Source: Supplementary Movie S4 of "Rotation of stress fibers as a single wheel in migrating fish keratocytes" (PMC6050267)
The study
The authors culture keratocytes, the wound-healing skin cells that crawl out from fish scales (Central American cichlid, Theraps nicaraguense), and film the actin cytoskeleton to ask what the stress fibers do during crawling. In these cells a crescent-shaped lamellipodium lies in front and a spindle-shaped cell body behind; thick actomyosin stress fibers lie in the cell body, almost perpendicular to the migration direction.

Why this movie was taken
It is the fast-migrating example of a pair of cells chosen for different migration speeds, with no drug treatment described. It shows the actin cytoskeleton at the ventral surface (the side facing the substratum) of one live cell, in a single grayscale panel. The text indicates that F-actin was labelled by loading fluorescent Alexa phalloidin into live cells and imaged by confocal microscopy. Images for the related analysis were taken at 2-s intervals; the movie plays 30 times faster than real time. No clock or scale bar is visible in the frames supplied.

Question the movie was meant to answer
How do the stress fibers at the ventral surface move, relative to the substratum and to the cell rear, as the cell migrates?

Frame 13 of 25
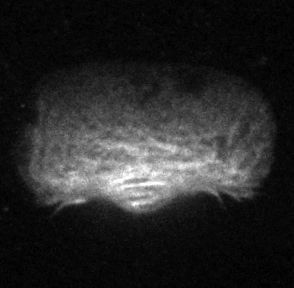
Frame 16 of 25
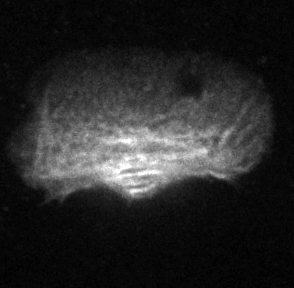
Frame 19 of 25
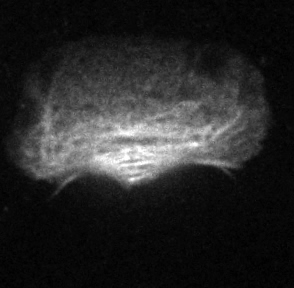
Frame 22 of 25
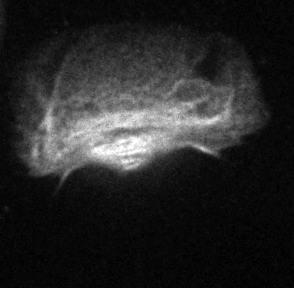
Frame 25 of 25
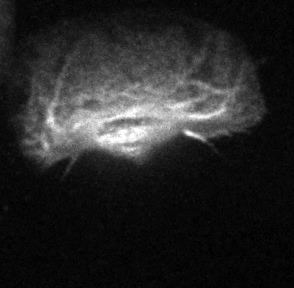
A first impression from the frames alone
A new bundle forms near the former side edge, and fresh protrusion breaks out beyond it. Seen: a faint straight line appears just inside the side margin around frames 11-13. A dim fringe then spreads outside it through about frame 16, later drawing partly back in. The bundle brightens, and its brightest node stays nearly fixed to the substratum from about frame 20 while the stack passes. From about frame 20 a second faint strand meets it in a Y. Inference: the old edge cable may be left behind as an internal, anchored boundary when a lateral lamellipodium escapes it. An anchored axial bundle is unlike the sliding transverse fibers.

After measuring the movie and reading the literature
Side actin cable forms, then protrusion spreads beyond
In one crawling fish skin cell, a front-to-back actin cable appears just inside one side edge, drifts slowly inward while it brightens, and thin actin-filled protrusion spreads out beyond it; most of the cable does not start at the old cell edge.

First, what could not be tested: the movie has F-actin only, so membrane position, adhesion and myosin are unknown, and this is one bundle on one of two flanks in one cell.

A keratocyte's sides normally move little, because polymerization and inward actin flow combine to set edge motion (PMC3086868). In Movie S4 a straight front-to-back line appears on the left flank at about frame 10, brightens relative to its surroundings and persists, while dim actin spreads beyond it. It is above filter noise and is not drift: the fixed specks move at most about 4 px, and opposite to the line.

The first reader thought the line was an old edge cable left behind. The rear half is not: it appears 12-14 px, about 1.7-2 µm, inside an F-actin edge present since frame 7. The front is mixed. The gap is 4-5 px at frame 11 but 10-16 px by frames 12-15, which counts against edge origin, although a fixed speck inflates this edge estimate. A notch beside the line falls below the edge threshold at frames 13-14 and then refills, without reaching background. It may be a brief retraction or only a thin or lifted patch.

The bundle is not fixed to the substratum. It drifts inward at about 5.6 µm/min and its node moves at about 3.5 µm/min, against about 15 µm/min for the stress-fiber stack. Slow movement is consistent with adhesion but does not show it. The fringe draws back only at the rear; its front keeps advancing, with late frames confused by a neighbour. The Y-strand is visible from frames 18-19, measurable from frame 20.

By eye, parallel ridges drift inward earlier on this flank and on the right one, so the bundle looks like the strongest of a series. Repetition is weak: 0 of 5 other movies show it measurably in an unperturbed cell. S8, after ablation, has a bundle that stays within 2 px over frames 85-125 while the edge moves outward beyond it, but its birth was not traced. S5 and S9 are undecided, since my automated score failed its positive control.

I infer, at about 60%, that flank actin was compacted by inward flow while protrusion continued outside. Keratocyte edge stalling with bundled actin, and protrusion beyond a slow adhesion-set boundary in other cells, are known. The source paper does not report or plot the event; Fig. 3 uses frame 1 and a midline strip. It is a modest new case of a known kind.

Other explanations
(1) Whole bundle is a former edge cable left behind by escaping lamellipodium: about 10%. For: 4-5 px gap at frame 11 in front, and a notch that empties and refills. Against: rear half starts 12-14 px inside an edge; front gap is 10-16 px by frames 12-15.
(2) Fold, ruffle or focus change produces line and notch: about 15% for the event, higher for the notch alone. For: similar dark patches open elsewhere in the lamellipodium; the notch stays above background (14.9 vs 8.5). Against: the line lasts about 15 frames, brightens and branches.
(3) Snag on the fixed speck at (23,105): about 10% as main cause. For: it lies beside the notch. Against: the line extends about 70 px; the speck also biases my edge measurement.
(4) Phalloidin-stabilized filaments: about 5% as main cause, cannot be excluded; live labelling was by phalloidin.

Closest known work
Nearest opened: PMC3086868 (passages), keratocyte polymerization plus retrograde flow, large adhesions at stalled edge portions, bundled versus branched actin. Same: cell type, bundling with reduced edge advance. Differs: population and steady-state; the passages read do not show the live birth of one flank bundle followed by protrusion beyond it.
PMC2535565 (opened in passages): fibroblasts and melanoma cells; nascent adhesions slow actin flow and the lamellipodium protrudes from a new base. Same: slow boundary, then protrusion outside. Differs: cell type, spreading front, adhesions imaged.
PMC3718327 (opened): stress-fiber review, no closer case in the passages returned.
PMC12582641 (opened by word search, no match).
PMC8553091 (abstract only): model producing arcs and microspikes.
From memory, untested: Burnette and colleagues 2011 on actin arcs; the id tried was not available.
Left as new: only the location and cell, a flank bundle in a fast keratocyte, n=1.

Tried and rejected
My first draft said the front half of the line coincided with the edge for frames 11-15; a check does not support this (gap 10-16 px by frames 12-15) and it was narrowed.
A generic near-vertical ridge score failed its positive control: 0.12-0.15 for the visible S4 bundle against 0.11-0.24 in S9. It says nothing about presence or absence in S5 or S9.
S8: ridge near +6 to +8 is seen at frame 55 and at frames 85-125, but not picked up at frames 60-80 and 120-px-scale tracking is incomplete; a second ridge at +23 to +26 (frames 65-85) is also there; edge readings at frames 95 and 120 are threshold failures. So 'bundle born at a paused margin' is not traced in S8.
Y-strand origin at a paused edge: only suggestive. S7 as myosin test: flank unreadable. Checks (partly) ended in script errors.

